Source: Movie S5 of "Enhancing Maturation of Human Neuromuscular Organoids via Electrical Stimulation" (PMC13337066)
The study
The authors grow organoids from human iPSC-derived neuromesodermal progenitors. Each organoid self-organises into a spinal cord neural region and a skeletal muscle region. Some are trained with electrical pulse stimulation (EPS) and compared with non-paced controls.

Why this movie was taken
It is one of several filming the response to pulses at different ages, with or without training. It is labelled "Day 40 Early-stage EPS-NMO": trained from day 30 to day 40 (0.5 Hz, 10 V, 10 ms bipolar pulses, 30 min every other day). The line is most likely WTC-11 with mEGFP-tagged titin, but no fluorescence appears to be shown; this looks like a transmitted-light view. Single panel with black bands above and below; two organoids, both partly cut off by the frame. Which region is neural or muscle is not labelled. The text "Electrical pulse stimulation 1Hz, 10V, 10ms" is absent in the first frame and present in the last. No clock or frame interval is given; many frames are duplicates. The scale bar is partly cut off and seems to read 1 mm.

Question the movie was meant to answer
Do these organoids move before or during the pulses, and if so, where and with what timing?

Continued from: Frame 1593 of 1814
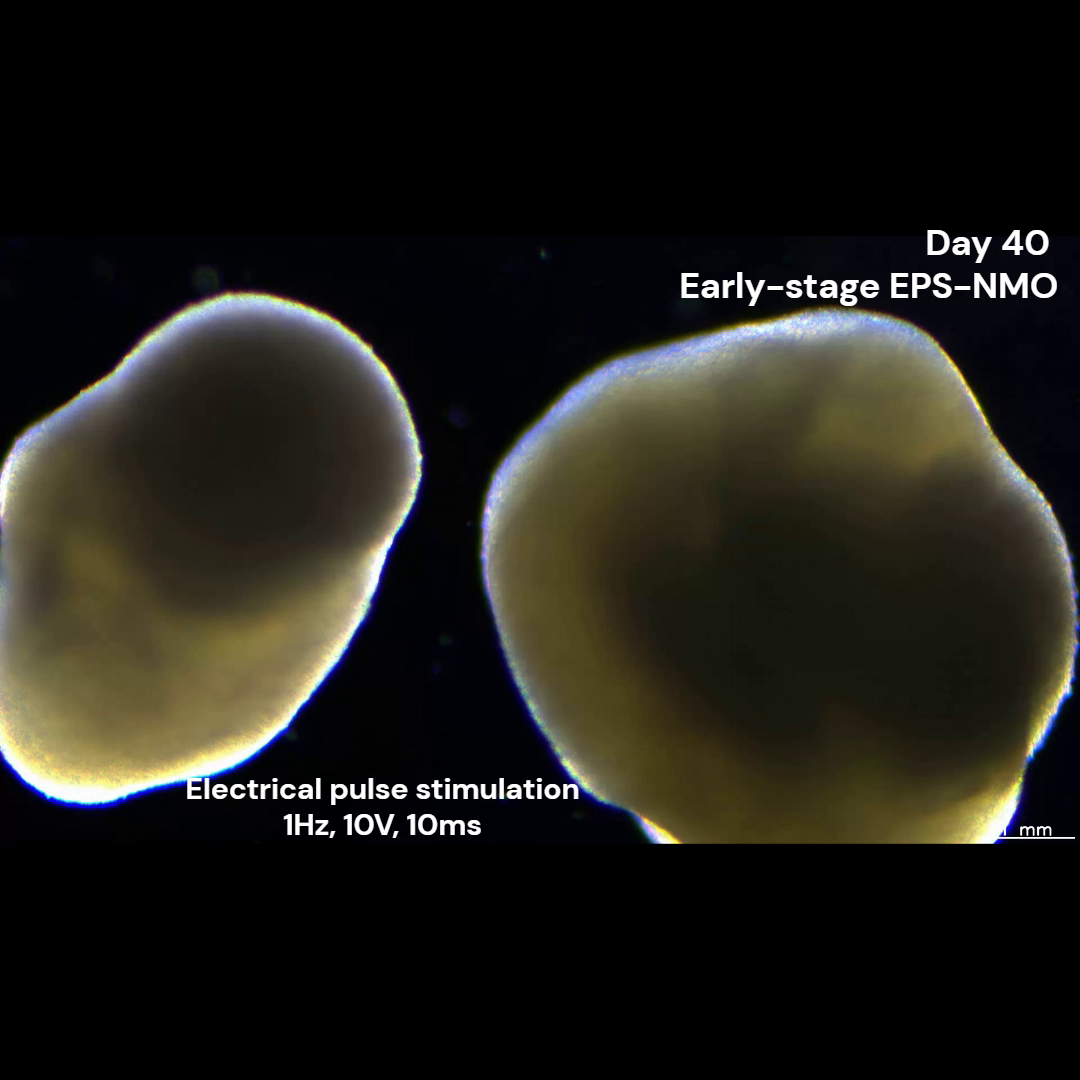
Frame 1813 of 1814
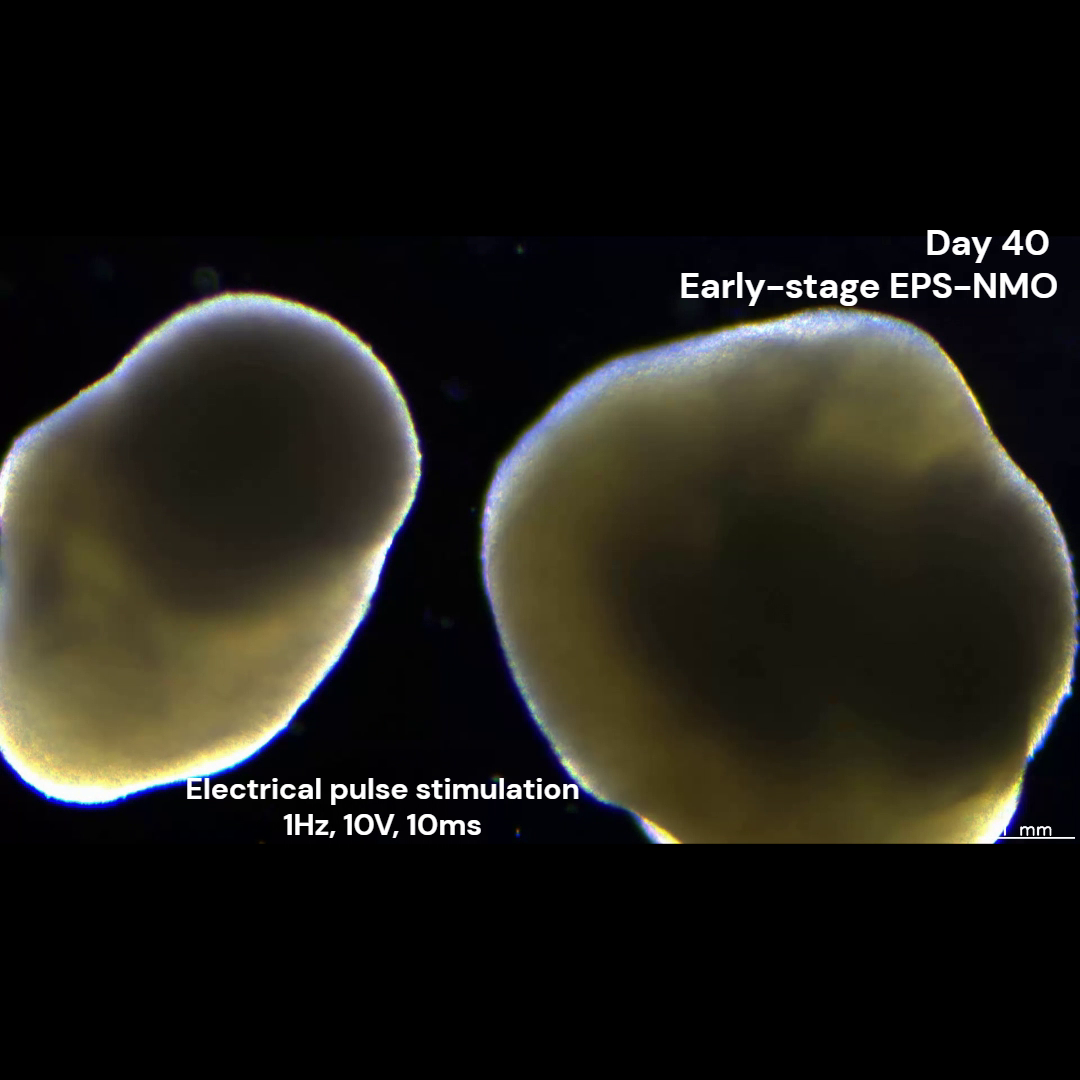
The muscle is still twitching in both organoids as the movie ends. The smaller one's outer neck contracts eight more times by about 24 µm, and the larger one's far flank by about 6 µm on the same beat; the facing margins that lie between the two bodies move far less, so most of the work is visible only on the outer flanks.

Across the movie I find no movement before the pulse label and then fifty successive twitches of the smaller organoid, with no beat skipped. The first few were the largest, the response settled within about ten beats, and by the end the neck's swing is roughly 30% smaller than in the early steady phase; the larger organoid's has fallen by more than half. Between twitches the neck remains 15–20 µm further in than before stimulation, from residual tension or a lasting rearrangement.

Pulses therefore drive contraction reliably at day 40 in these organoids. The movie cannot say whether they do so through motor neurons or by exciting fibres directly; a blocker of acetylcholine receptors would help. The label stays on to the end, so recovery after pulsing is not seen.

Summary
Neuromuscular organoids contain spinal neurons and skeletal muscle. A pulse can fire motor axons or depolarise fibres directly; calcium release then lets sarcomeres shorten. Through the baseline neither organoid's muscle visibly contracts. The pulse label appears between frames 325 and 329, and both organoids start contracting within about eight frames. The smaller one's neck, on the flank away from its neighbour, pinches in by almost 80 µm; the larger one's far flank draws in by about 40 µm. Fifty twitches of the smaller organoid follow to the end, with the larger one keeping the same beat. The first pulls also shift and tilt the smaller organoid, which creeps back most of the way over the next several hundred frames. The neck's swing settles at about 35 µm and declines to about 24 µm; the larger organoid's falls from about 15 to 6 µm. Between twitches the neck stays 15–20 µm further in than before stimulation, from residual tension or rearrangement.

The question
The movie answers it for movement. Before the label neither organoid moves beyond a few micrometres. During pulses both do: the smaller mainly at its outer neck, with slight movement of the lobe and translucent end, and the larger mainly along its far flank. The twitches repeat every 29–30 frames with none skipped, which is 1 Hz if the file plays at 30 frames per second; the interval is not stated and single pulses are not marked. A silent baseline, onset at the label and a shared tempo in two separate organoids make pulse-evoked contraction much the best explanation. The authors' day-40 non-paced control (Movie S4) is also quiet before its label and twitches rhythmically afterwards, so this movie does not show that training was needed. Nerve-driven and direct activation remain unseparated.

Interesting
1. The smaller organoid bends most at the outer junction between its dense and translucent parts. Active fibres may span this border, or the neck may be the most flexible place. I am confident of the site, not of its cause. Staining for titin, neurons and acetylcholine receptors after displacement mapping would separate these.

2. The route of excitation is open. In the authors' day-60 non-paced organoid filmed with curare at 10 nM (Movie S11), rhythmic movement continues after the curare label, which fits direct fibre excitation or an incomplete block. In another human model, contraction triggered by light-activated neurons was stopped by 10 µM curare (PMC10730704). Pulsing a day-40 organoid with a full block would be the test. Confidence that some activation here is direct is low to moderate.

3. The response shrinks without failing, and twice the smaller organoid's neck stalls halfway through relaxation (around frames 800–820 and 1545–1565). Fatigue, falling calcium release or reduced recruitment could cause the decline, and an added spontaneous contraction the stalls. Calcium imaging during the same pulse train would distinguish them. Confidence in the decline is high, in any cause low. A particle in the gap drifts smoothly without clear jolts, so medium shaken by each pulse is unlikely to explain the twitches.

